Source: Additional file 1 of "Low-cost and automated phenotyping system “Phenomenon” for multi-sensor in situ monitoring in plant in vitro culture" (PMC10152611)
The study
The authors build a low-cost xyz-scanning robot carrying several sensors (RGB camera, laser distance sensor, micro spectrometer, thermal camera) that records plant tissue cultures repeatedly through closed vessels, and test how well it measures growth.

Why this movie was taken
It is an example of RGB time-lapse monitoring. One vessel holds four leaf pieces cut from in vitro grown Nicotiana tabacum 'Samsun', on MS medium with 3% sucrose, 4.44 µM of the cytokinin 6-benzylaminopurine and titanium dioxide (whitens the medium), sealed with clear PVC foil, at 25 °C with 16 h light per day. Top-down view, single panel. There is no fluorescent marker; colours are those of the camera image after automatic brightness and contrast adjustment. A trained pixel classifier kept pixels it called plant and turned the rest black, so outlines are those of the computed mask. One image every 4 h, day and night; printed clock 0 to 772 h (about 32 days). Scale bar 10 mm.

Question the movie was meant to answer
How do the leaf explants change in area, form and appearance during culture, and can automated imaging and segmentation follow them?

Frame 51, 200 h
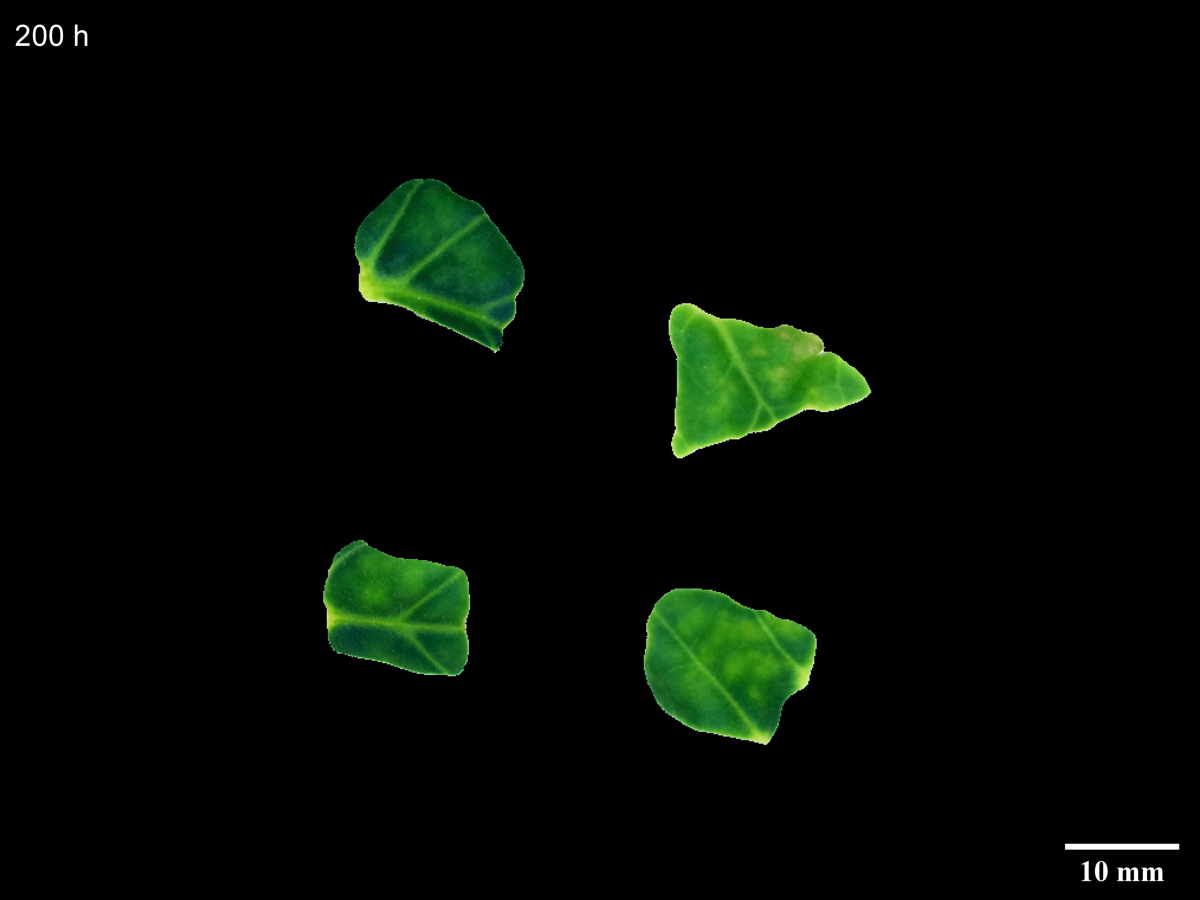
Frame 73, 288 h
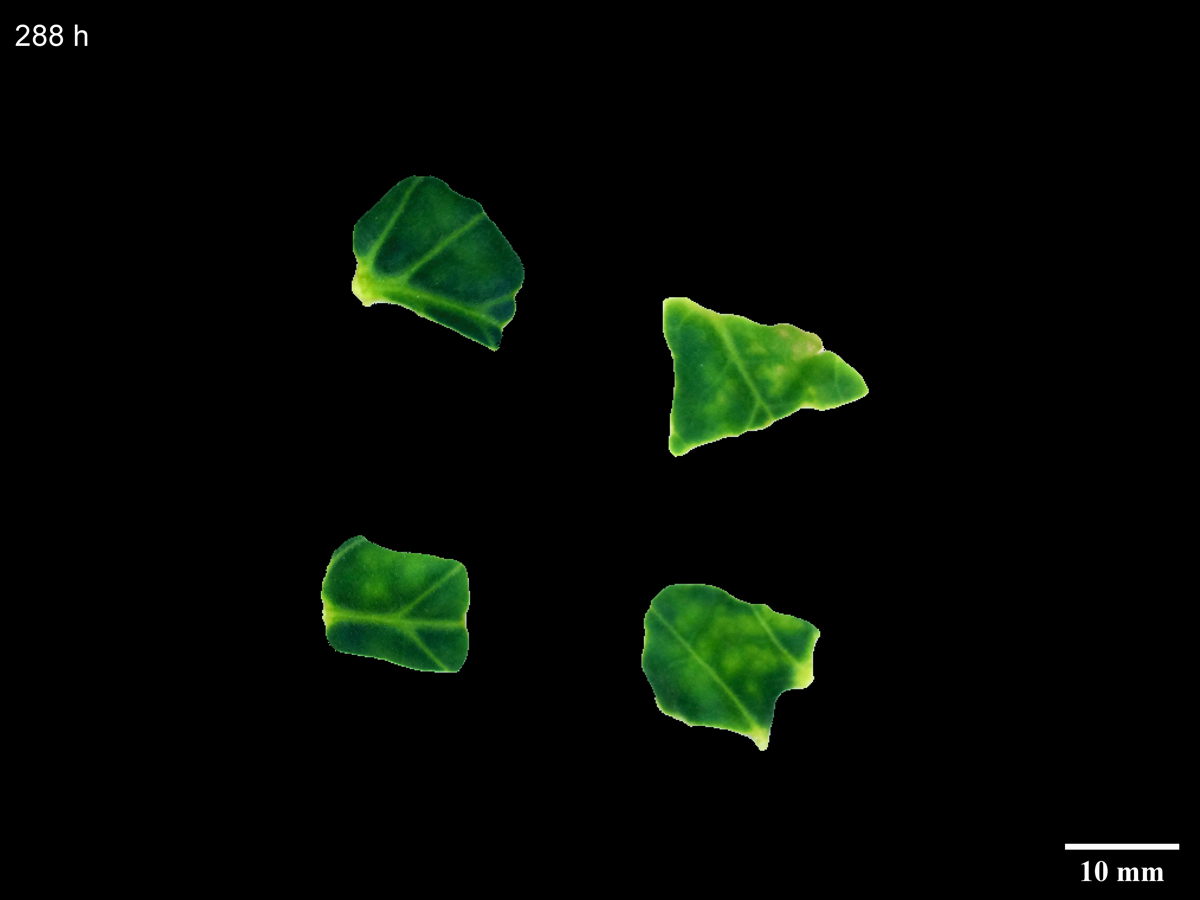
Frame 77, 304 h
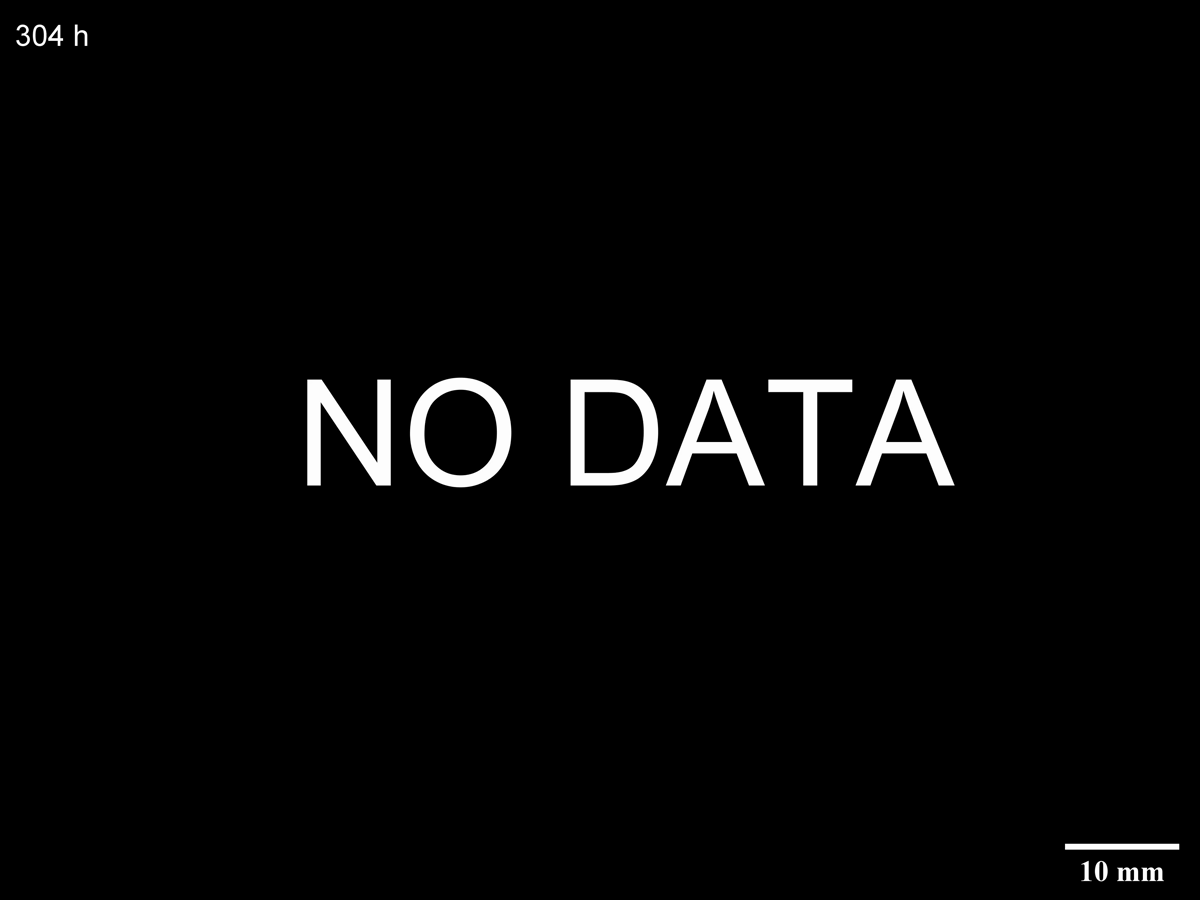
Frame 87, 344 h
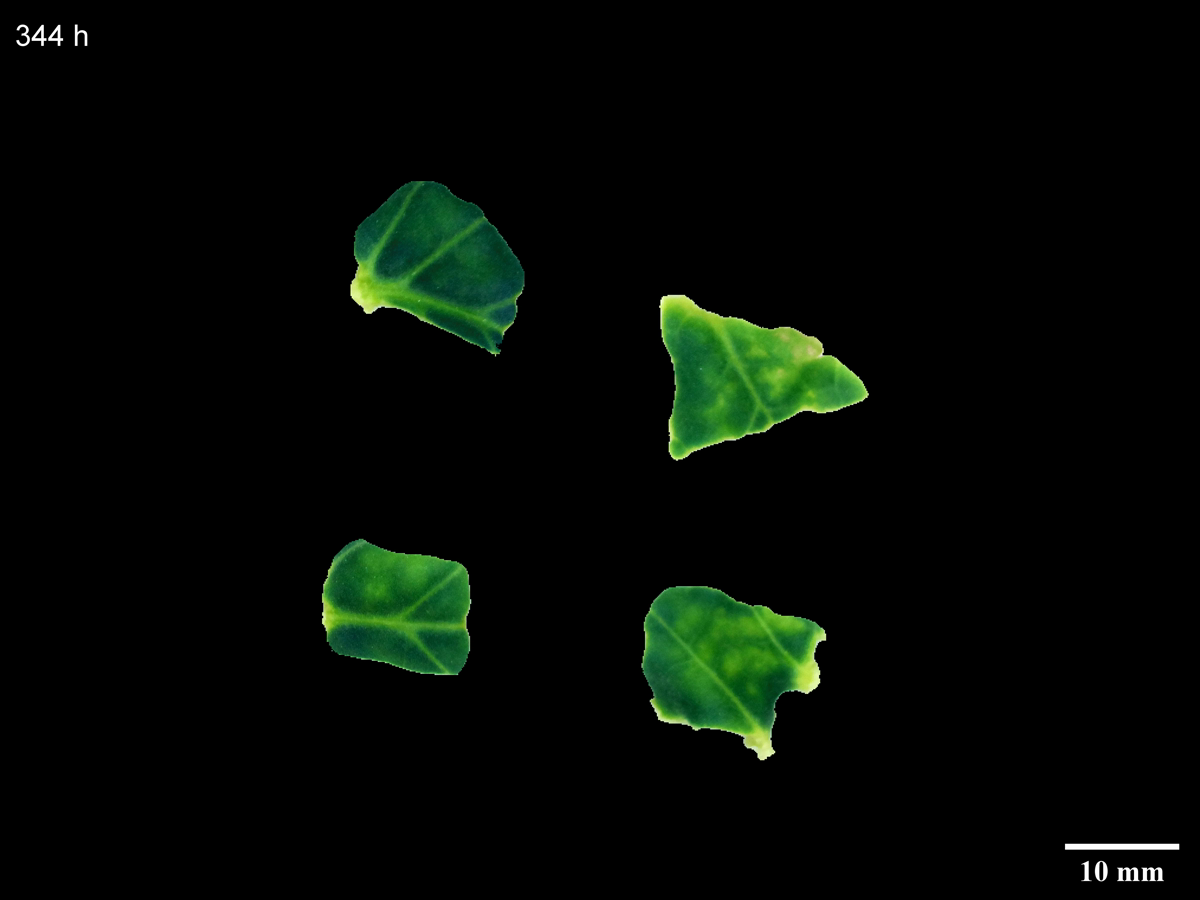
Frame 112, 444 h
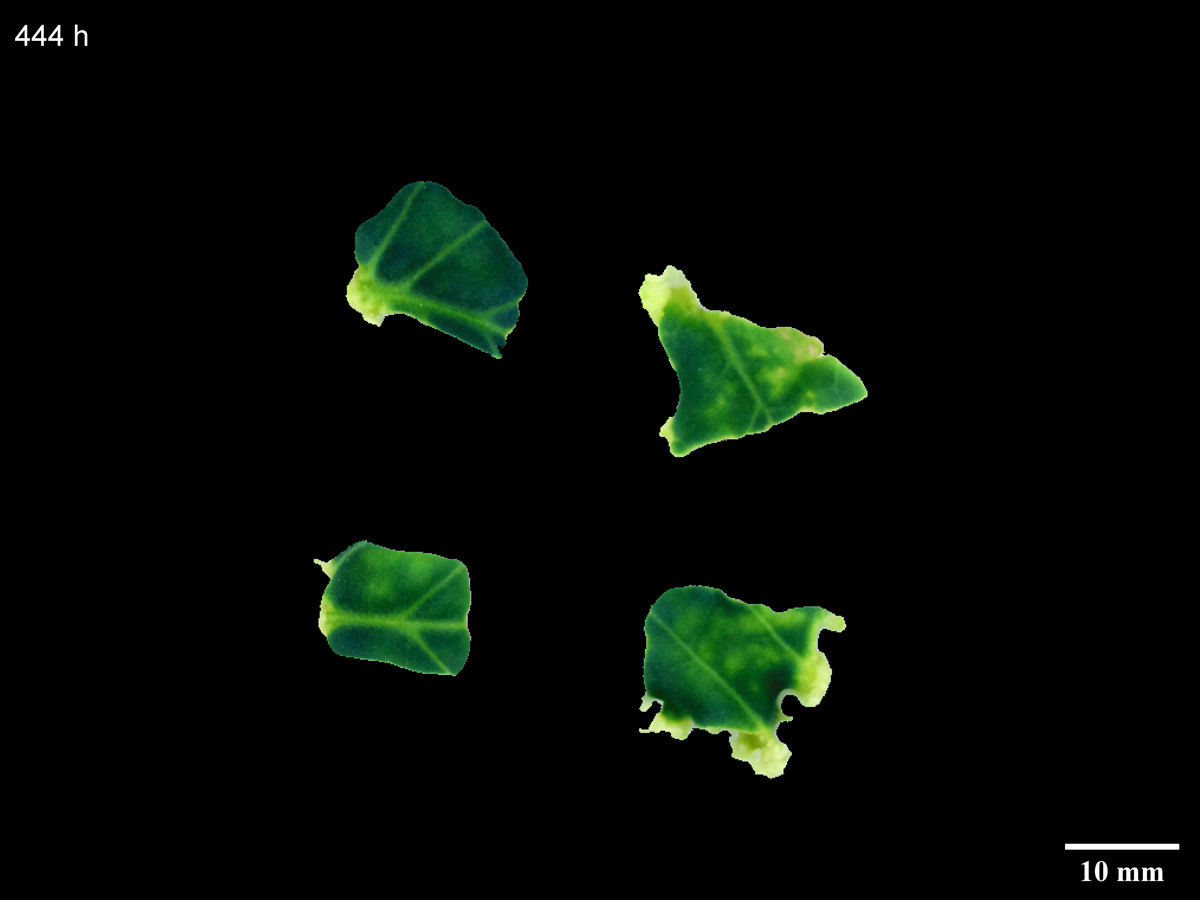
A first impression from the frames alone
Regeneration is one-sided along the veins: one cut end proliferates while the opposite end of the same vein stays almost silent. Seen in frames: in the lower-left piece, callus and leaves form only at the left edge, and the other cut end of the same prominent vein shows no callus in 772 h. In the upper-left piece, the knob forms at the vein base from which laterals diverge, and the opposite end shows only a small pale bump from about 676 h. The lower-right diagonal vein also proliferates first at its lower end, while its upper-left end stays smooth for hundreds of hours. Established knowledge: auxin moves directionally through vascular tissue and collects at basal cut ends. Inference: branching of the laterals suggests that the active ends on the two left pieces are basal (toward the petiole), so with no auxin listed in the medium the leaf's own transported auxin may set where tissue regenerates. The leaf polarity of each piece was not recorded, so this is an interpretation.

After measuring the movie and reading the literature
Leaf pieces regrow first at one vein end
In one dish of four tobacco leaf pieces, each of six veins that could be scored at both cut ends grew new tissue at or beside one end 5 to 16 days before the other, so the second end was late and usually weak rather than silent; why is untested.

What is untested comes first: no piece has a recorded leaf orientation, and nothing in the movie measures auxin. The one orientation check possible, vein taper, was inconclusive. The cause therefore cannot be told.

What is seen is a strong difference in timing. I followed both cut ends of six veins in the four tobacco pieces and measured new tissue beyond the 200 h outline. In 6 of 6 veins one end started first. Onsets were 264 against 544 h in the upper-left midvein, 344 against 648 h in the lower-left midvein, and 264 against 660 h and 264 against 484 h in the two lower-right veins. A small lateral in the lower-left piece started at 432 h at one end, and 556 to 676 h at the other. The upper-right vein exit started at 372 h, weakly, and its forked end had no pale onset by 712 h. First onsets did not change with colour threshold, and raw photographs show the same sides.

The first reader overstated the silence. The right end of the lower-left midvein forms a nub from about 592-604 h; later it is hidden, apparently by lifted medium. The upper-left opposite end is active by 544 h.

A strict vein rule also fails. In the lower-right piece a corner with no evident vein proliferates strongly, and in the upper-right piece most callus lies at a corner beside the vein exit. In the lower-right second vein the late end is eventually as overgrown as the first.

Vein branching places the leaf base at the active side in the 3 of 4 pieces where it can be read, but I read it knowing the outcome. Basal bias is my best inference, at about 60%. Transported auxin is plausible, at about 35%: an auxin reporter gathers in vessels near the wound in Arabidopsis leaves. Extra vascular tissue at the base or uneven contact with the medium could also act. Published signs differ: tomato cotyledons favour the proximal part, and peach leaves the petiole, while citrus segments, paper mulberry and blueberry show the reverse.

The paper displays these explants in Figs 6 and, apparently, 13A but reports only area. I score it as a new case of a known kind, from one vessel. Marking orientation at cutting, and scoring the authors' other three vessels, would be the next step.

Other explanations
1. More vascular or competent tissue at the basal end, with no auxin transport needed, about 30%. For: the two left pieces have broad pale bases from the start. Against as sole cause: the lower-right veins are thinner (mid-vein 4.5 and 5.25 px against 12.1 and 10.9 px) yet start as early as any and proliferate more; but this compares different pieces, so leaf age or position could offset it.
2. Uneven contact with medium, curling, or cut damage at one end or corner, about 20%. For: corners are favoured, and pieces later lie beside cracked medium. Against: the same side leads on both scored axes in the lower-left and the lower-right piece. Contact was not measured.
3. Chance or selection of ends after the fact, about 10%. Four explants only.
4. Segmentation or colour artefact, under 5% for the bias. It is visible in unsegmented Fig. 6A and unchanged by colour threshold. Mask loss or covering does explain the vanishing lower-left right end.
These overlap with basal bias (rival 1 is another cause of it), so they do not sum to 100%.

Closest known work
Nearest: PMC7432687 (opened by passages): tomato Micro-Tom cotyledons, proximal segments form most shoots, with higher CYCD3-1, STM and WUS. Same: proximal bias in a leaf-like organ of the same family. Differs: separate segments, not two ends of one vein. Left as new: the within-piece delay between ends of the same vein, in a time-lapse, in tobacco.
PMC5301932 (opened): detached Arabidopsis leaf, DR5 signal moves to vasculature near the wound. Same: proposed mechanism. Differs: roots, no hormone added.
PMC5550681 (opened): review of the same idea.
PMC7357001 (opened): peach leaves with petiole, most shoots at the petiole. Same: basal site, BAP. Differs: whole leaves.
Opposite or neutral: PMC5727491 (opened), citrus segments on BAP, basal auxin inhibits shoots; PMC7874615 (opened), paper mulberry leaf, better with the distal end in the medium; PMC7677692 (opened), blueberry, apical leaf portion 97% against basal 84%.
No comparison of ends found in passages read: PMC13562028 petunia leaf on cytokinin; PMC11280594 tobacco leaf, no match for vein or polarity.
The search covers only titles and abstracts of open papers; older tissue-culture work on explant polarity is probably not covered.

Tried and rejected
Angular count of pale tissue around the blade centre: showed the side, but mixed veins and margins with callus. Fixed discs at ends: confirmed the side, but drift distorted late values and missed the lower-left right nub; replaced by tracked ends. The first upper-right disc was on the corner, not the vein exit; separated in a check and re-measured at the exit in a check, which weakens that piece. Vein taper as a test of base against tip: inconclusive, one clear taper, two nearly none, one reversed or failed. Nub counts at 756 and 772 h include the neighbouring explant and are not used. Tracked pale counts fall late at some first ends (lower-right main vein 431 px at 484 h to 4 at 688 h) while all new tissue stays near 500 px: the callus greens, darkens or is overgrown, so pale counts are used for onset, not final size. The late end of the lower-left small lateral may be covered by shoots growing over from the first end, so its onset is uncertain.

